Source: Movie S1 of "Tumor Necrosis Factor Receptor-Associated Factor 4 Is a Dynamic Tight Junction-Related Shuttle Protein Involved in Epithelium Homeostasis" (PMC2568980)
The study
The authors examine where TRAF4, an adaptor/scaffold protein, is found in cultured epithelial cells and human breast tissue, how this relates to cell-cell junctions, and whether TRAF4 affects signalling.

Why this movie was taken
It is a fluorescence recovery after photobleaching (FRAP) experiment. Living MDCK cells (canine kidney epithelium) were transfected with TRAF4 fused to the yellow fluorescent protein EYFP and left 72 hours to polarize. An argon laser bleached all the tight junctions of one cell, at its contacts with neighbours. Bleaching is irreversible, so any later signal there comes from protein already in the cell. Single panel, confocal microscope, 37°C; the orange-red display shows EYFP-TRAF4 signal, brighter meaning more. Images were taken every 3.3 s for about 150 s. No clock or scale bar is visible in the frames supplied. The caption mentions one representative cell; a second, dimmer cell is visible at upper left, and the paper's other FRAP movie is similar, so the match rests partly on file order.

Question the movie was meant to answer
How does EYFP-TRAF4 fluorescence in the bleached zone behave over time after bleaching?

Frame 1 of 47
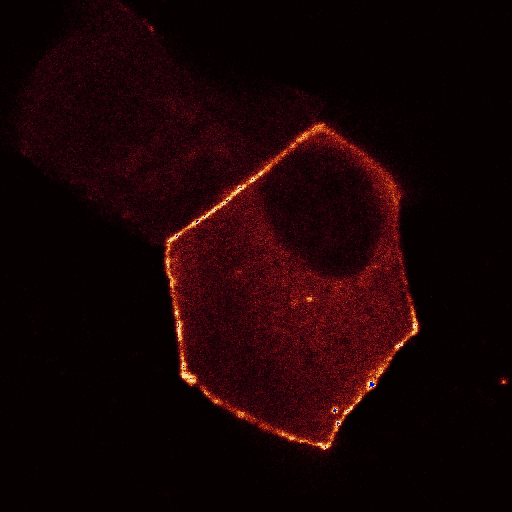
The transfected MDCK cell holds EYFP-TRAF4 in two pools: one concentrated at its contacts with neighbours, the other spread through the cytoplasm. In a polarized epithelium, tight junctions belt each cell near its apex, sealing the gap between cells, with transmembrane proteins such as claudins and occludin anchored to cytoplasmic scaffolds. TRAF4 is an adaptor with no membrane-spanning segment, so it presumably stays at the junction by binding partners there; its TRAF domain is known to bind membrane phosphoinositides, which helps recruit it to tight junctions in mammary epithelial cells (PMC3848981). The frame alone, without a junction marker, cannot separate tight junctions from the adjoining lateral membrane.

The cell appears unbleached: a nearly continuous bright line follows its polygonal border, and a few spots saturate the detector, so the starting level there is underestimated. The cytoplasm is unevenly labelled even at rest, nearly twice as bright beside the nucleus as in the part of the cell farthest from it, perhaps because cell thickness or organelle content differs. A few puncta stand out, while the large dark oval is probably the nucleus, largely excluding the fusion protein. Most neighbours are dark and presumably express none, so most of the border signal must belong to this cell; only the side facing the dimly expressing neighbour could be shared.

Bleaching the border will ask whether junctional TRAF4 is fixed in place or exchanges with the cytoplasmic pool. Fast return would mean brief binding; a lasting dark border would mean stable anchoring.

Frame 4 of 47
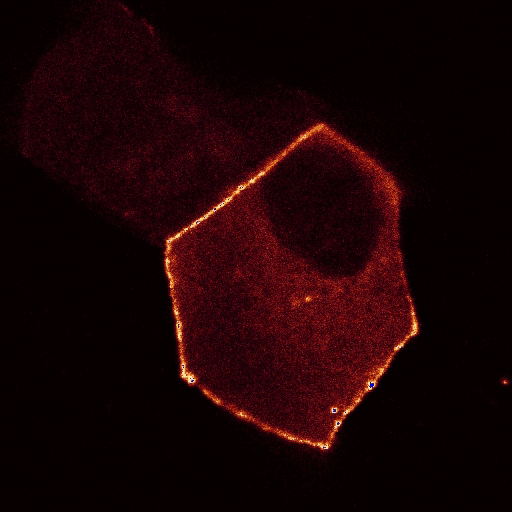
EYFP-TRAF4 holds steady in this cell over roughly 10 s: the junctional belt, the cytoplasmic pool and the dim nucleus all keep their levels to within frame-to-frame noise, and the border has not yet been bleached. The imaging scans cause no obvious fading, so these frames serve as the baseline for judging recovery, although the saturated spots still hide the true peak levels.

The brightest accumulations at the cell corners and along the contacts stay in place, as does the punctum just inside the lower border, so these clusters persist as structures over seconds. That does not mean their molecules are fixed. A constant border would look the same if TRAF4 were locked to its partners or if binding and release simply balanced. Bleaching is needed to tell these apart, because it marks the molecules already at the junction.

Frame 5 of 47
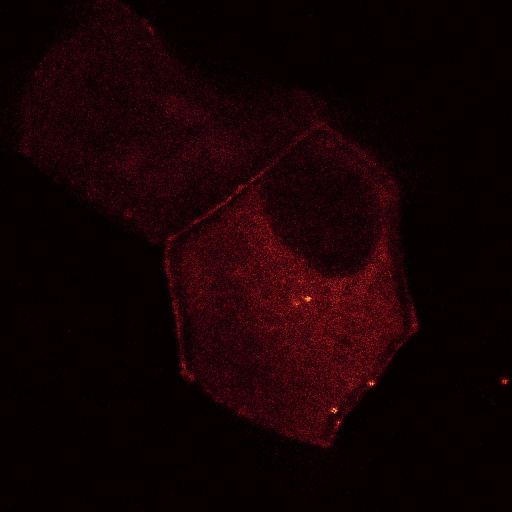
The laser has now destroyed the fluorescence of most EYFP-TRAF4 at this cell's junctions. The TRAF4 molecules themselves are probably still there, bound but invisible. The once-bright belt has dropped to a faint line, roughly a quarter to a third of its starting signal, around a polygon whose corners and sides have not moved, so the contacts appear intact. The cytoplasm beside the nucleus and its puncta keep nearly all their signal, within about 5% of before, which makes a general loss of signal unlikely and leaves a large fluorescent reserve.

Along several sides, a darker strip lies just inside the border, so the bleach also caught nearby cytoplasm, and diffusion had not yet evened it out when this frame was scanned. The faint line still stands out from that strip. It could be TRAF4 that escaped bleaching or fresh molecules already binding, and one frame cannot tell which. The clusters along the lower contact also dimmed but remain visible, so bleaching was uneven. Recovery can be counted from here only if bleaching has finished.

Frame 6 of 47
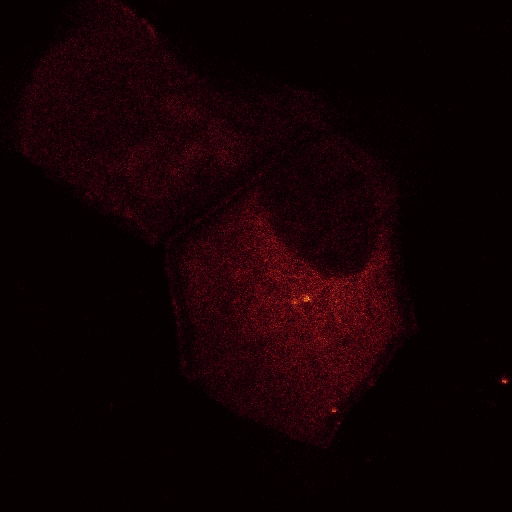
The junctions have lost most of the EYFP-TRAF4 fluorescence that remained a frame ago, almost certainly because the laser bleached them again. The border now barely stands out, and the large cluster on the lower contact has nearly vanished while the punctum just inside the border has dimmed. This frame is a candidate for the starting level of recovery, unless more bleaching follows.

TRAF4 simply leaving the junction would not explain the darkened cytoplasm beside it. Along the contact with the dim neighbour, dark strips now flank the junction on both sides, so the bleach also reached that cell's edge. The outer cytoplasm has lost roughly a fifth of its signal, by bleaching or by mixing with bleached molecules, while the central puncta stay sharp and the cytoplasm beside the nucleus barely changes, which argues against a focus shift. Fluorescent TRAF4 therefore remains plentiful inside the cell, but it has not yet refilled the periphery. Net recovery cannot be judged while bleaching outpaces any resupply.

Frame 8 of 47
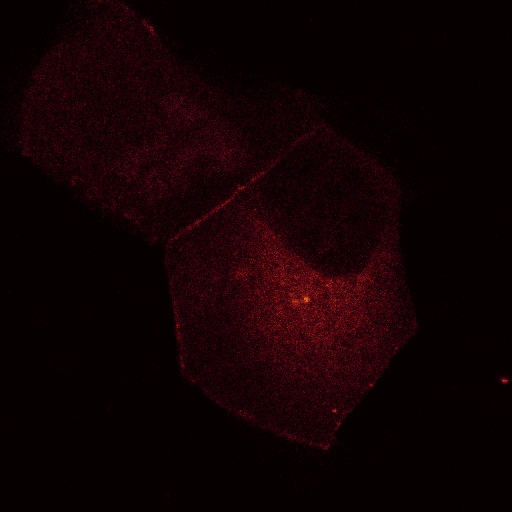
EYFP-TRAF4 is already returning to the junctions, probably as fluorescent molecules from the cytoplasm replace bleached ones there. Bleaching apparently continued through frame 7, when the belt almost disappeared, so that frame, not frame 6, is the better starting level. By the next frame, nominally about 3.3 s later, a thin line again traces much of the polygon.

This line is brighter than the cytoplasm beside it, so diffusion filling the bleached strip cannot explain it alone; incoming TRAF4 must be concentrating at the contacts, presumably by binding partners there. The outer cytoplasm has meanwhile dimmed, leaving the brightest pool beside the nucleus, as expected if bleached and fluorescent molecules are mixing and some of the latter are being captured. Repeated bleaching also lowered this supply.

Recovery is strongest along the contact with the dim neighbour, where both cells could contribute. The belt remains far below baseline, so the size of the exchanging fraction is still unknown.

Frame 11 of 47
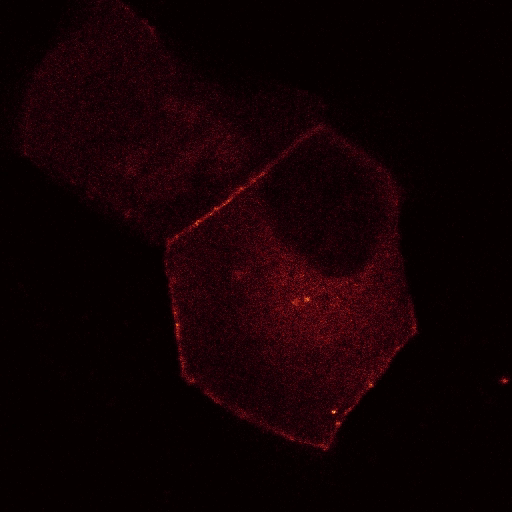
The junctions keep gaining fluorescent EYFP-TRAF4 over these roughly 10 s, rising to about a third or more of their starting signal along most sides, while the cytoplasmic pool beside the nucleus dims by nearly a tenth. That reciprocal change supports exchange: bleached molecules probably leave their binding sites and fluorescent ones take their place. New synthesis would be too slow, since EYFP needs minutes to mature.

Contacts facing dark neighbours brighten too, so this cell's own pool can supply them; the contact with the dim neighbour still leads slightly. Small clusters return at the lower contact, and the punctum just inside it brightens, in the places they held before. The binding sites therefore seem to persist while the TRAF4 on them turns over.

Most of the outer cytoplasm stays at a low, steady level although the central pool is shrinking, as expected if what reaches it is passed on to the border. The cytoplasm was already brighter beside the nucleus before bleaching, but that gradient is now steeper, nearly threefold instead of about twofold, so the excess marks fluorescent TRAF4 still spreading outward. TRAF proteins form trimers (PMC3848981), so slow diffusion of large complexes may contribute, as may capture at the junction. Supply could thus partly set the recovery rate. The border is still below baseline and rising, so no plateau defines the mobile fraction yet.

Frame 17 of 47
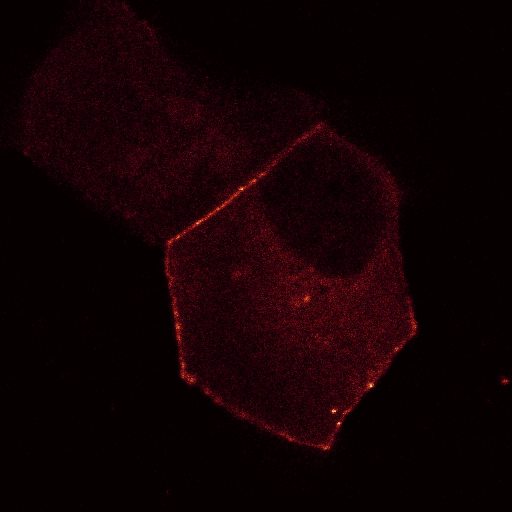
The junctions keep accumulating fluorescent EYFP-TRAF4 over this nominal 20 s, gradually rather than in a burst, so exchange with the cytoplasm continues beyond the first rapid return. The best-labelled contacts now approach half their starting signal. The long contact facing a dark neighbour beside the shared one forms a clear, nearly continuous line although the cytoplasm next to it stays dim. Binding sites there evidently concentrate TRAF4 well above the local supply.

The pool beside the nucleus loses about another 15%, while the outer cytoplasm holds its level. The gradient between them is easing back toward the roughly twofold difference that existed before bleaching but is still steeper. A freely diffusing protein of this size would usually even out within seconds, so the lingering excess suggests that TRAF4 is slowed by large complexes or transient binding, or drained by capture at the border.

The dim neighbour's cytoplasm hardly changes, even beside the shared contact, so it shows no sign of giving up much TRAF4. The contact beside the nucleus remains faint and broad. It was already among the weaker sides before bleaching, and the thin cytoplasm squeezed between it and the nucleus has refilled just as slowly, so local supply may limit it. No plateau is evident yet.

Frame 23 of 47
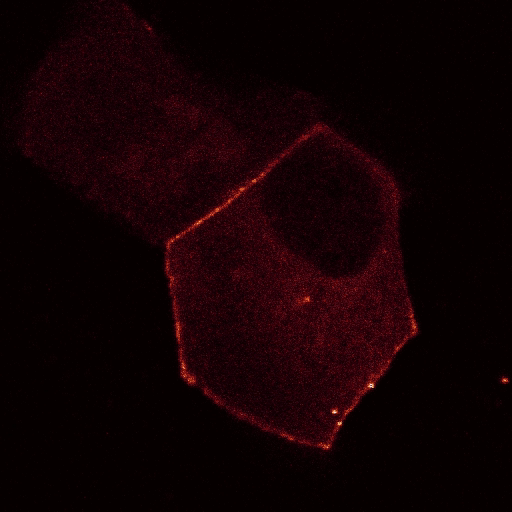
Net exchange of EYFP-TRAF4 between cytoplasm and junction is slowing, about 50 s after the last apparent bleach. The contact with the dim neighbour, which led the recovery, gains only a few per cent over this interval, so gain and loss of fluorescent molecules there may be close to balanced. The contacts facing dark neighbours still gain about 5 to 10%.

The largest cluster on the lower contact brightens more clearly, while the punctum just inside the border gains no more than the belt does. The cluster may hold many binding sites that take longer to refill, or release TRAF4 more slowly; such small spots are also sensitive to slight focus shifts.

The pool beside the nucleus dims further, and the cytoplasm is now close to its original pattern, about twice as bright beside the nucleus as far from it. As the extra gradient left by bleaching fades, delivery across the cell should limit recovery less. The belt remains at about half its starting level, but this need not mean the missing fraction is immobile: bleaching destroyed much of the cell's total fluorescence, so even complete exchange would fall short.

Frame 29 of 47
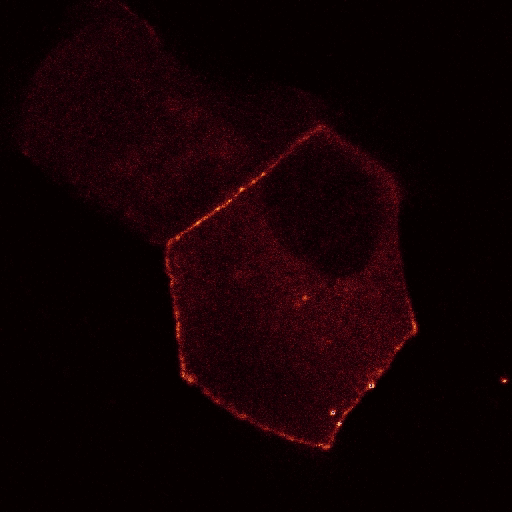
EYFP-TRAF4 at the junctions is now approaching a steady level. Over this nominal 20 s, most contacts gain less than about 5%, little more than frame-to-frame flicker; only the contact farthest from the nucleus still brightens clearly, by roughly 15%, perhaps because fluorescent TRAF4 reaches it last. The cytoplasm beside the nucleus dims a little and the extra gradient left by bleaching has gone: the cytoplasm is again about twice as bright there as at the far side, as before bleaching. A flattening curve does not mean exchange has stopped: TRAF4 probably keeps binding and leaving, but arriving and departing molecules now carry similar proportions of fluorescence.

The largest cluster on the lower contact and the punctum just inside it reach detector saturation at their centres in some frames. They have recovered substantially, but they flicker from frame to frame and saturation hides their true level, so whether they are still filling cannot be told.

The contact beside the nucleus remains well below the others as a share of its starting level, in step with the narrow cytoplasm next to it, consistent with limited local supply. Slow imaging-induced fading could also mask a small continuing gain elsewhere.

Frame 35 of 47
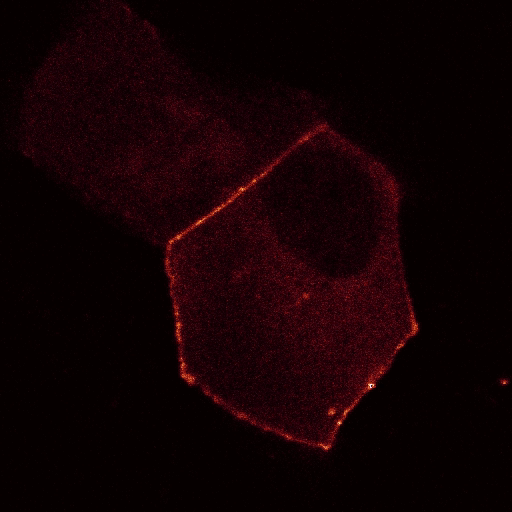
EYFP-TRAF4 at the junctions has settled close to a plateau, about 90 s after the last apparent bleach. Over this nominal 20 s, most contacts change little more than they flicker between frames. The cytoplasm beside the nucleus loses only a few per cent, about as much as the dim neighbour's does, so slow imaging fade may explain much of that, and arrival and departure of fluorescent TRAF4 at the border are probably close to balanced. The belt and the cytoplasm have now come to similar shares of their starting signal, a little over half. That is what nearly complete exchange within a depleted pool would give, so the low belt is not by itself a sign of immobile TRAF4.

The punctum just inside the lower border looks dimmer and more diffuse in this frame, but its average over neighbouring frames has barely changed, so a brief movement out of focus is more likely than release of TRAF4.

The contact beside the nucleus remains lower, at about 40% of its start. The narrow cytoplasm next to it is also only at about 40%, against about half beside the other contacts, so poor local supply between the membrane and the nucleus remains a good explanation. A tilted, partly out-of-focus membrane may add to the blur.

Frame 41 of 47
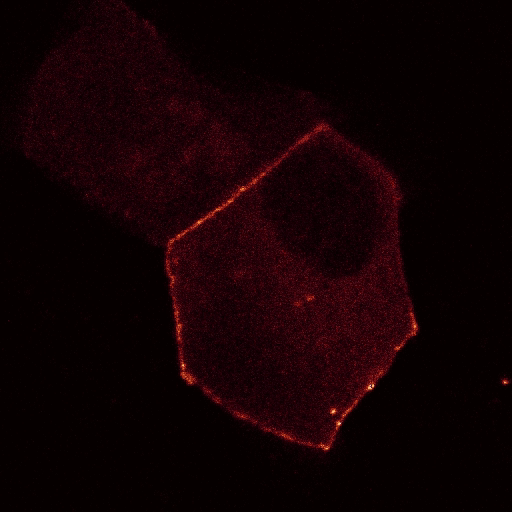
The junctional EYFP-TRAF4 stays at its plateau over this nominal 20 s, now about 110 s after the last apparent bleach. Nearly all contacts change no more than frame-to-frame flicker, and the cytoplasm dims by only a few per cent. Because the junctions remain clearly brighter than this cytoplasm, the balance still favours TRAF4 held at the contacts, even though the earlier recovery showed that at least part of it turns over.

The punctum just inside the lower border is sharp again after its momentary blur, which favours slight focus movement over release of TRAF4. In the central cytoplasm, the fainter of the two neighbouring puncta, both present since before bleaching, becomes distinct again after fading for a few frames. It probably moved back into the optical plane, and its identity is unknown without an organelle marker; neither change measurably affects the junctional level.

The contact beside the nucleus and the narrow cytoplasm next to it remain at about 40% of their starting signal. Their shared lag suggests that the nucleus restricts resupply of this corner, although a tilted membrane could still contribute.

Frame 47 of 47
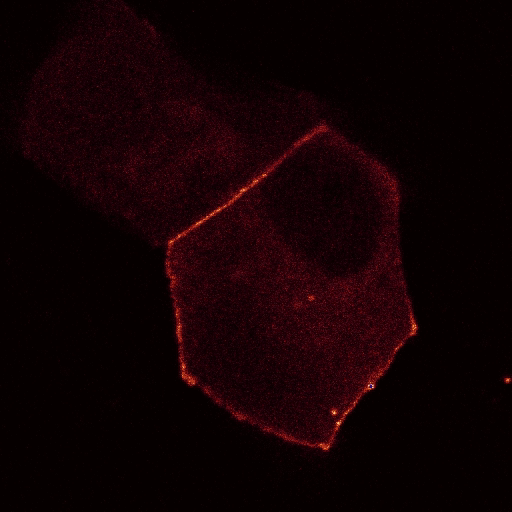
The junctional EYFP-TRAF4 holds its plateau to the end of the movie, about 130 s after the last apparent bleach. The contacts and the cytoplasm change little beyond the flicker between frames. The fainter central punctum fades again in the last frames while its brighter neighbour persists; it has come and gone since before bleaching, so this probably reflects small focus shifts or movement.

Over the whole movie, the junction regained fluorescence quickly at first, reaching half of its eventual recovery about 8 to 12 s after the last apparent bleach, then slowed over tens of seconds and levelled off. Because the entire visible belt was bleached, little of this return could come from TRAF4 sliding along it. Cytoplasmic supply fits best, since the cell interior lost nearly as much signal in this plane as the border gained, although lateral membrane outside the plane may contribute. Junctional TRAF4 is therefore dynamic, held at persistent sites by reversible binding.

The belt ends at roughly half its starting signal along most sides, and so does the cytoplasm, so the original ratio between the two is nearly restored. The shortfall is thus largely explained by the depleted fluorescent pool and leaves little need for a large stably bound fraction. A small one could remain hidden, because some spots were saturated at the start and display brightness may not be proportional to protein.

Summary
TRAF4 in this MDCK cell sits in two connected pools: a belt at its contacts with neighbours, and a cytoplasmic pool largely excluded from the probable nucleus and, even at rest, about twice as bright beside the nucleus as far from it. Before bleaching (0 to about 10 s, frames 1–4), both pools were steady. From about 13 to 20 s (frames 5–7), repeated bleaching nearly erased the belt, darkened the cytoplasm beside it and removed about half of the cell's signal in this plane, while the cell centre kept a bright reserve. By about 23 s (frame 8), fluorescent TRAF4 was concentrating at the contacts again. The belt kept brightening to about 53 s (frame 17) as the reserve dimmed, slowed by about 73 s (frame 23), and was close to a plateau from about 90 s (frame 29) to the end at about 152 s. Belt and cytoplasm both finished at roughly half their starting signal. The simplest account is that TRAF4 binds reversibly to persistent junctional sites, with the cytoplasm supplying replacements: the interior lost nearly as much signal as the border gained. Membrane outside the optical plane could also contribute. The junction scaffold ZO-1 likewise turns over rapidly in cultured cells, mainly by exchange with a cytoplasmic pool (PMC3747223).

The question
Fluorescence in the bleached zone returns quickly at first, slows over tens of seconds and then levels off below its starting value. Half of the eventual recovery is reached about 8 to 12 s after the last apparent bleach. Frames 1–4 give the baseline, 5–7 the loss, 8–17 the main recovery and 29–47 the plateau. Junctional TRAF4 is therefore exchangeable.

The shortfall does not point to much immobile TRAF4. The belt and the cytoplasm end at similar fractions of their starting signal, so the original ratio between them is nearly restored, as expected when nearly all the junctional protein exchanges with a half-depleted pool. This remains an estimate: saturated clusters hide peak values, display brightness may not be proportional to protein, and imaging may cause some fading (the dim neighbour loses about 15% over the movie, part of it when its edge was bleached). The half-time also mixes diffusion with binding, so it is not an unbinding rate. One cell, without a junction marker here, limits generality.

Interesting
1. Bleaching steepens the resting cytoplasmic gradient from about twofold to nearly threefold, and the excess takes roughly a minute to disappear (frames 8–29). TRAF4 may diffuse slowly in large complexes, or be drained by capture at the border. I am fairly sure of the excess and of its return to the resting pattern, not of the cause. Photoactivating cytoplasmic TRAF4 alongside free EYFP, and testing a trimerization-deficient mutant, could help.

2. Clusters on the lower contact and at corners reappear where they were (frames 1, 17, 47). Stable scaffolds may hold exchanging TRAF4. I am confident of the positions, less so of the mechanism. Co-imaging ZO-1 and bleaching single clusters, with z-stacks to control focus, would test this.

3. The dim neighbour shows no comparable belt along its other borders, although the contact it shares is bright. Its contribution to that contact may be small, its belt may lie in another plane, or recruitment may depend on expression or polarity. Confidence is low. Z-stacks, and cells expressing differently coloured TRAF4 on each side of a contact, could distinguish these.

4. The contact beside the nucleus and the narrow cytoplasm next to it recover together and end at only about 40% of their starting signal (frames 8–47). The nucleus may restrict resupply of this corner. Confidence is moderate; bleaching that contact alone, in several focal planes, would test it.

